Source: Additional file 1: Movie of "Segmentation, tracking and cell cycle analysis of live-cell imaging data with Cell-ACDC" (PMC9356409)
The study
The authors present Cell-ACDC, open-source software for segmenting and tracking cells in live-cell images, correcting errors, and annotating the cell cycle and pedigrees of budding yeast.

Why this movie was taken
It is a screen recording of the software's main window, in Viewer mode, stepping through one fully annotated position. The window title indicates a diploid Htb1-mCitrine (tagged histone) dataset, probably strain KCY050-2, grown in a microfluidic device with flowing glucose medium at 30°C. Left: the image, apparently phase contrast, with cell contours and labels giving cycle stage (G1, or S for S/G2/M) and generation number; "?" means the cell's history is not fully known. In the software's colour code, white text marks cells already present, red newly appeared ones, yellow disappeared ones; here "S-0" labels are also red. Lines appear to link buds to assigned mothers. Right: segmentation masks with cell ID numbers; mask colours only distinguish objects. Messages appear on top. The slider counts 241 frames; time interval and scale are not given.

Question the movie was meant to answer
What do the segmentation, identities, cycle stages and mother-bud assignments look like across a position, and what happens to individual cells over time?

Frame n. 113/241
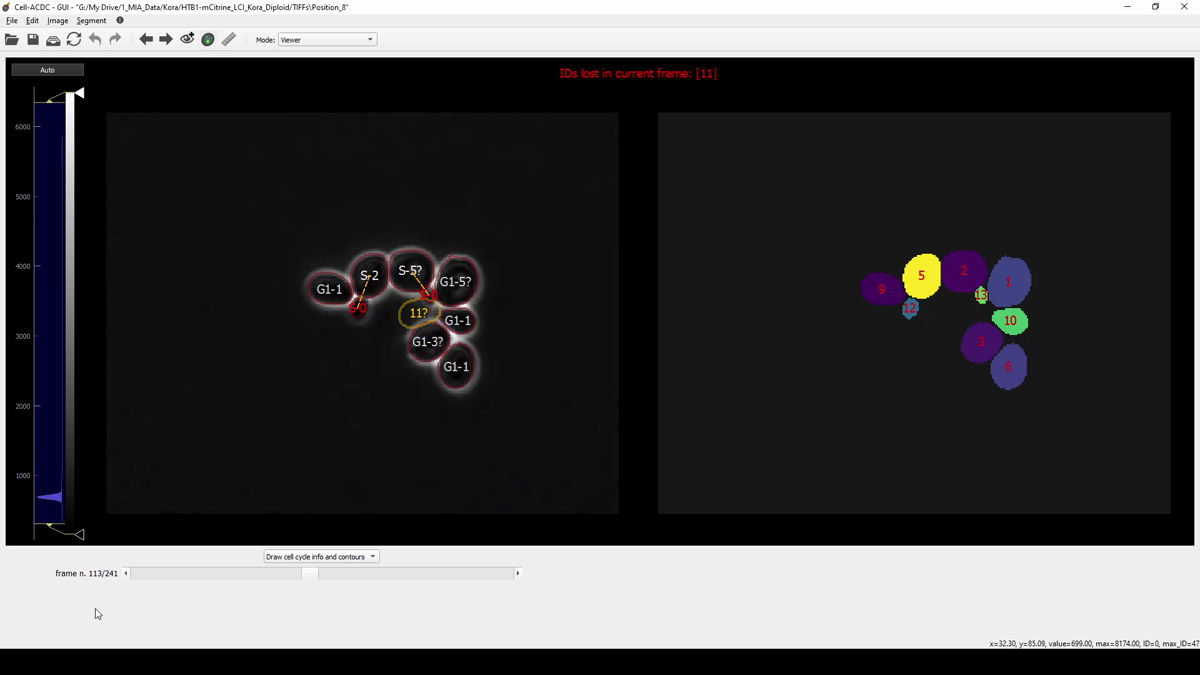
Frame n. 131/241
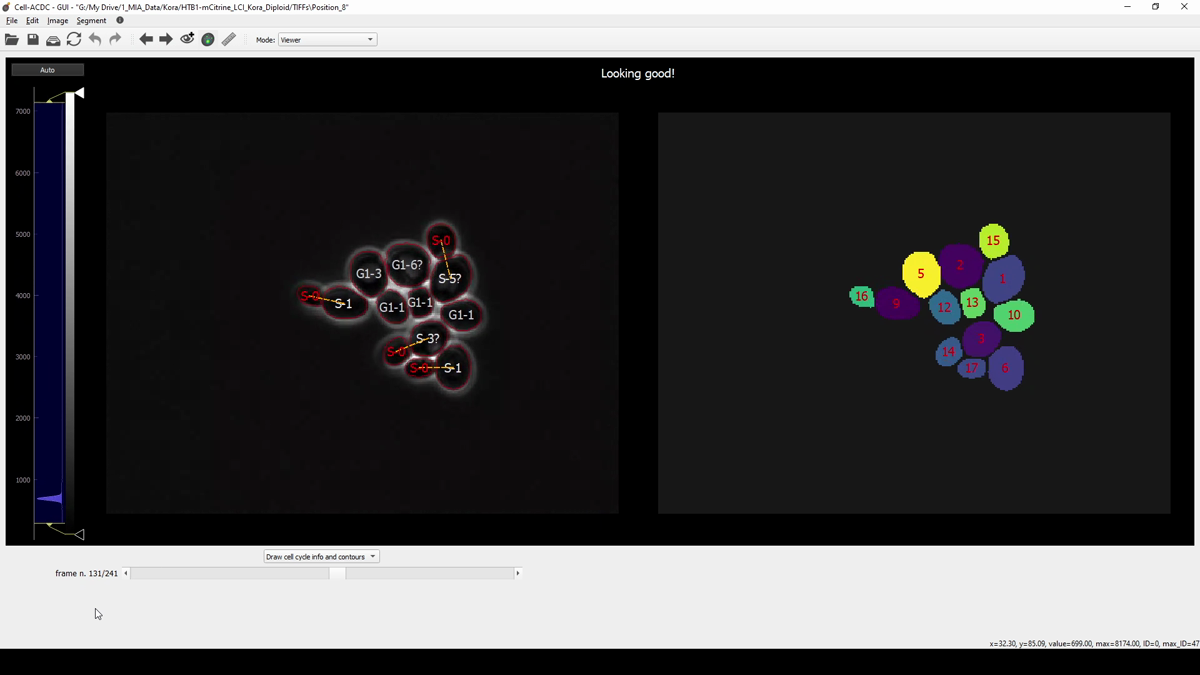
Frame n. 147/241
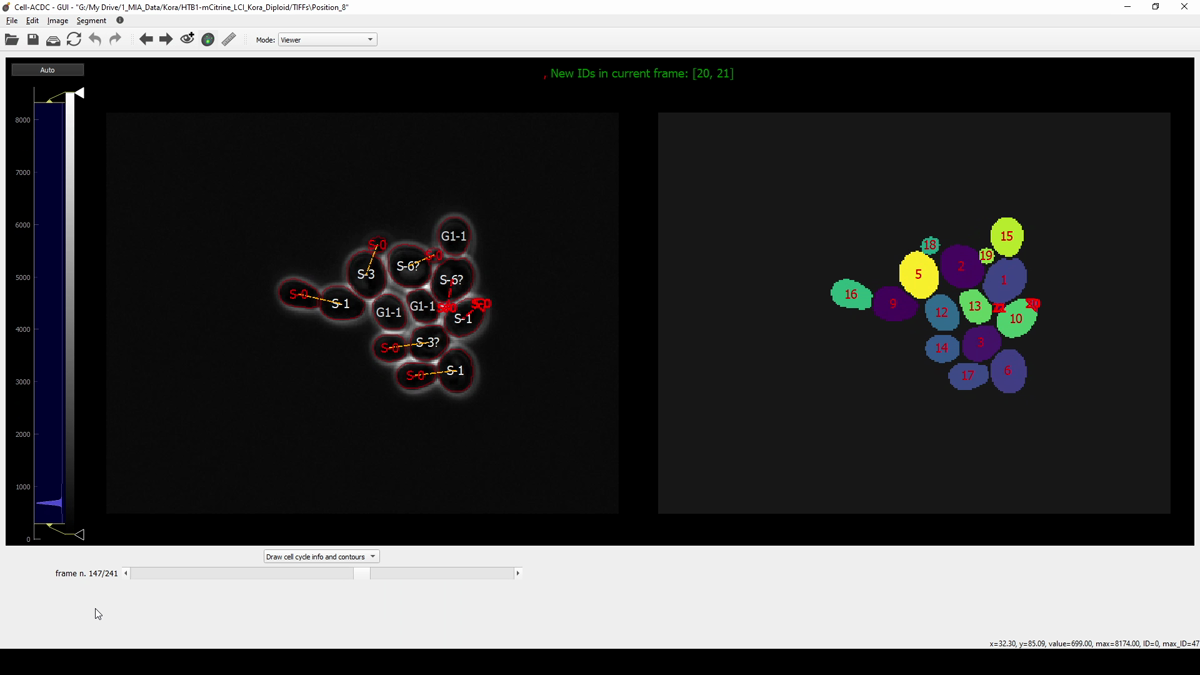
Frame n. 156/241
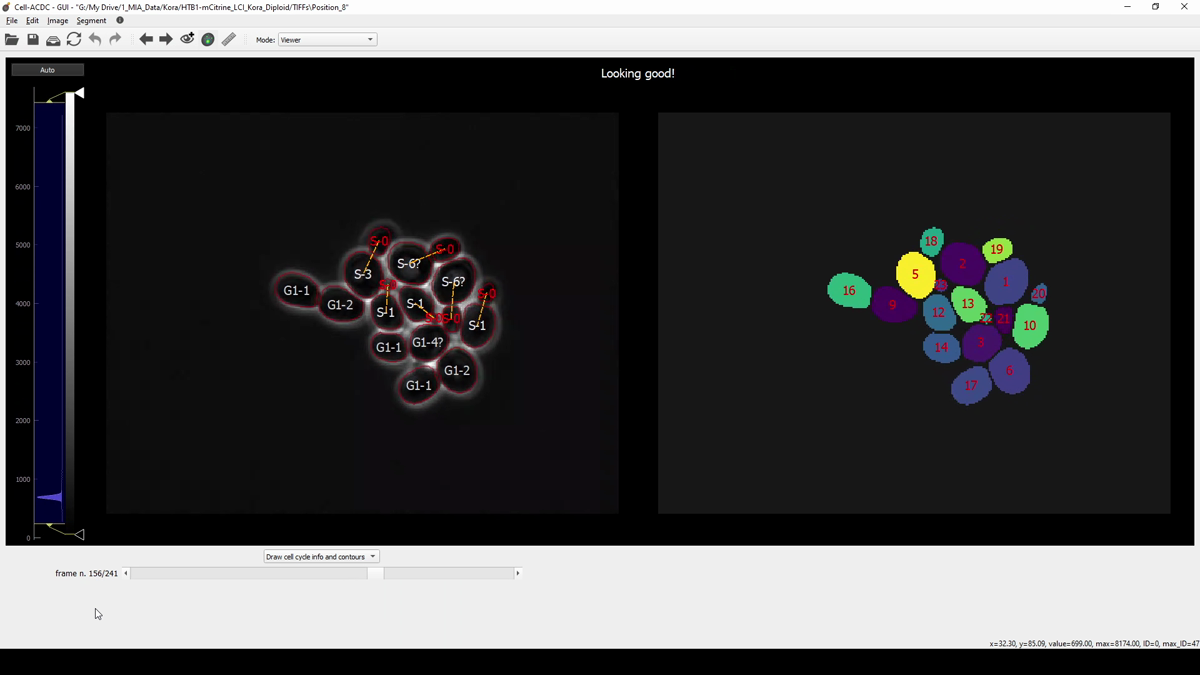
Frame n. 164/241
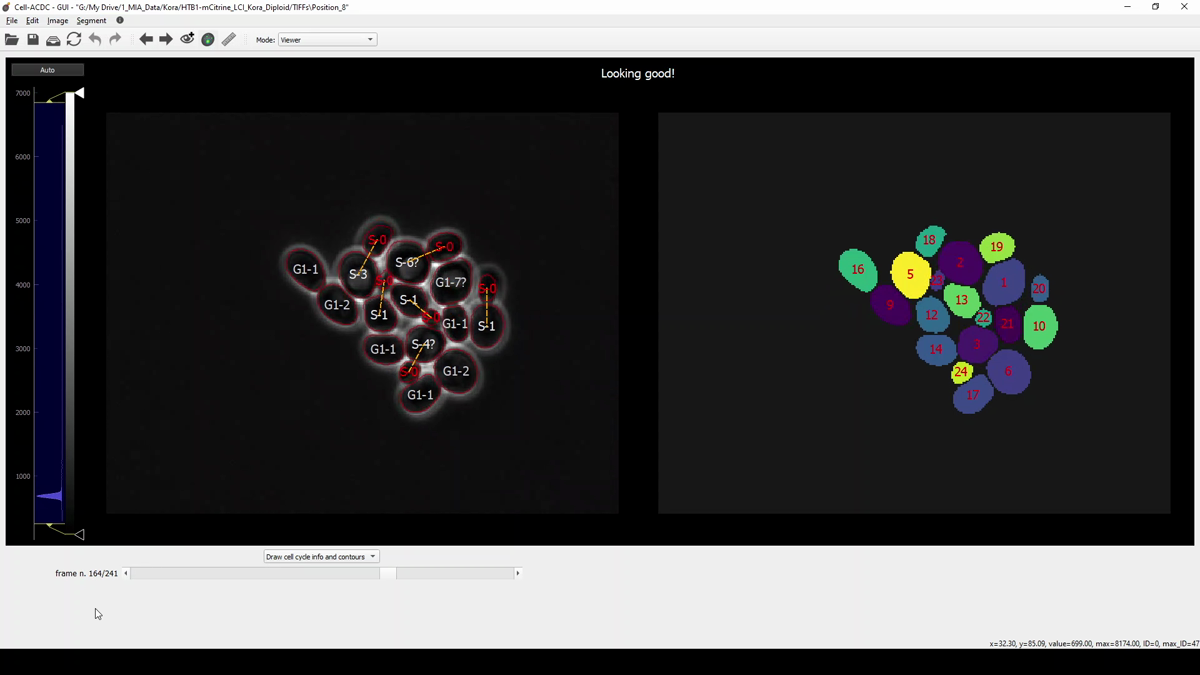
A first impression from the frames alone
The three very short budded phases are each followed by an unusually long mother G1, so bud-to-bud time is nearly conserved. Annotated intervals recorded in the notes: 5–12 budded 17 frames then G1 about 20; 2–13 budded 15 then G1 about 16; 1–21 budded 17 then G1 about 22. In other cycles, mothers 1, 2, 3 and 5 had budded phases of about 23–39 frames and G1 of about 6–13. Bud-to-bud intervals barely register the anomaly: cell 5 about 31, 37, 36; cell 2 about 40, 31, 39; cell 1 about 31, 31, 33, 39. Late bud detection should lengthen the preceding G1, but those were short (about 6, 13, 8). The simplest inference is that division was annotated too early for three buds whose necks are hidden among neighbours. Real compensation between the phases is the more interesting alternative. Early annotation would also make daughters 12, 13 and 21 look small at birth and slow in G1 (about 31, 28, 29), so it could create part of the size-versus-G1 correlation in the summary.

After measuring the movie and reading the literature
Short budding then long rest: possibly division-label timing
In this hand-annotated yeast movie three budded phases are labelled as unusually short and the following rests as unusually long; mother swelling suggests that one of the three divisions (1 of 3) was marked about 8 frames too early, while in the other two it agrees with the label, and the histone images that would decide are not in the movie.

The test that would settle this, histone segregation at frames 122, 126 and 164, cannot be run from the movie. What follows is indirect.

A budding yeast mother alternates between carrying a bud and a short unbudded rest (G1); here a person marked each switch. I recovered the clock and the labels. The first reader's numbers hold in 3 of 3 cycles: budded phases of 17, 15 and 17 frames followed by G1s of 20, 16 and 22, whereas the other 11 complete pairs of the same four mothers have G1 of 6-13 and budded phases of 23-39 (one unfinished cycle has 21). Bud-to-bud time is near-steady in 3 of 4 mothers; cell 3 drifts up.

The negative relation comes only from those three cycles: rho is -0.46 with them, +0.10 without. Moving a division mark earlier shortens one phase and lengthens the next equally, so the pattern cannot separate error from compensation. Mother 9 and cell 6 have long later G1s after ordinary budded phases.

As an independent cue I used mother swelling. Its best fit lies within two frames of the label in 9 of 11 controls. In 5-12 it comes 8 frames late, at bud age 25, an ordinary budded duration, and the bud had been swinging around its mother up to the label. As the authors mark division from sudden bud movement, a false cue is plausible but untested. Against this, bud 12 slows its growth at the label, and by a cruder measure 2 of 14 controls swell as late. An early mark is therefore favoured, not shown.

In 2-13 and 1-21 swelling fits one frame after the label, so the main proxy contradicts the proposal in 2 of 3 cycles. The proxy has false peaks, and neighbours also gain area around 1-21. Bud 21 grows fast for five more frames, pointing the other way, though 2 of 14 controls do so too. These two remain undecided.

The proposed effect on daughters is weak. Daughters 12, 13 and 21 spend 31, 28 and 29 frames in G1, but others range from 9 to over 50; only bud 13 is smaller at its label than all others.

The paper gives the labelling rule but does not report these cycles in the figures that show this dataset. The nearest paper opened describes drug-slowed cycles with shortened daughter G1, a different situation. The only other movie opened is two frames of the same position. Verdict: observation confirmed; early annotation favoured in one of three cycles; low interest beyond a caution about movement-based division timing.

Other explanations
1. Real compensation between phases: for, swelling agrees with the label in 2 of 3 flagged cycles, and bud 12 slows at its label; against, no negative trend in the other 11 pairs (rho +0.10), cell 3 not constant, and label error makes the same pattern. About 0.1-0.15. Short phases genuine in 2-13 and/or 1-21 without any compensating mechanism: about 0.4.
2. Late bud detection: the preceding G1s were 6, 13 and 8, within the ordinary 6-13; 0.1.
3. Wrong mother assignment: bud 12 moves away from cell 9 and stays with cell 5; 13 and 21 touch several cells and cannot be excluded. About 0.1. Authors report 90.5% automatic pairing accuracy.
4. Focus, display or crowding changing all masks: at frame 127 cells move oppositely (cell 2 +88, cell 3 -96, cell 9 -72, cell 10 +185 px); at 166, five of six other cells gain 28-53 px, so only part of cell 1's +79 may be its own. About 0.15 for the 1-21 swelling result.

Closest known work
PMC9356409 (source, opened): states the movement-based rule and its difficulty; does not report these cycles, and I found no error rate for division timing.
PMC6085122 (nearest, opened in passages): histone-based phase timing in yeast microcolonies; with hydroxyurea an 'apparent compensatory decline in G1 duration in the daughters', while mothers slow down; septin and nuclear division tightly linked (r 0.94, offset 5.6 min). Same: one phase offsetting another. Different: drug-treated, daughters, marker-based.
PMC8270936 (opened in passages): published study behind the raw data; defines G1, H-period and G2/M durations; no phase anticorrelation in the passages read.
PMC6303054 (abstract opening only): size-invariant bud-duration timer. PMC6315284 (abstract opening only): unbudded and budded contributions to size.
Left as new: only the labelling anomaly itself, 3 cycles in one position.

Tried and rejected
Watershed segmentation over-split small cells because of the overlaid ID text; replaced by colour-connected regions. Mother-bud mask gap: no consistent change at division in controls. Bud-growth kink as a division clock: in 14 controls it ranges from 21.5 frames before to 6.5 after the label, so weak; flagged cycles +5.0 (1-21), -2.0 (2-13, at search edge), +0.5 (5-12). Largest mother up-step: controls -15 to +11; flagged +4, +1, +8, all inside that range. Mother-bud angle jump: at the label in some controls (5-9, 3-10, 1-7) but absent or misplaced in others (3-14, 6-17, 9-16). The leave-one-out loop stopped at the last control (5-29), too close to the movie's end. My first draft gave the leave-one-out result as 8 of 11 within 2 frames; the recount is 9 of 11. It also left out bud 12's slowing at its label, which counts against my reading.

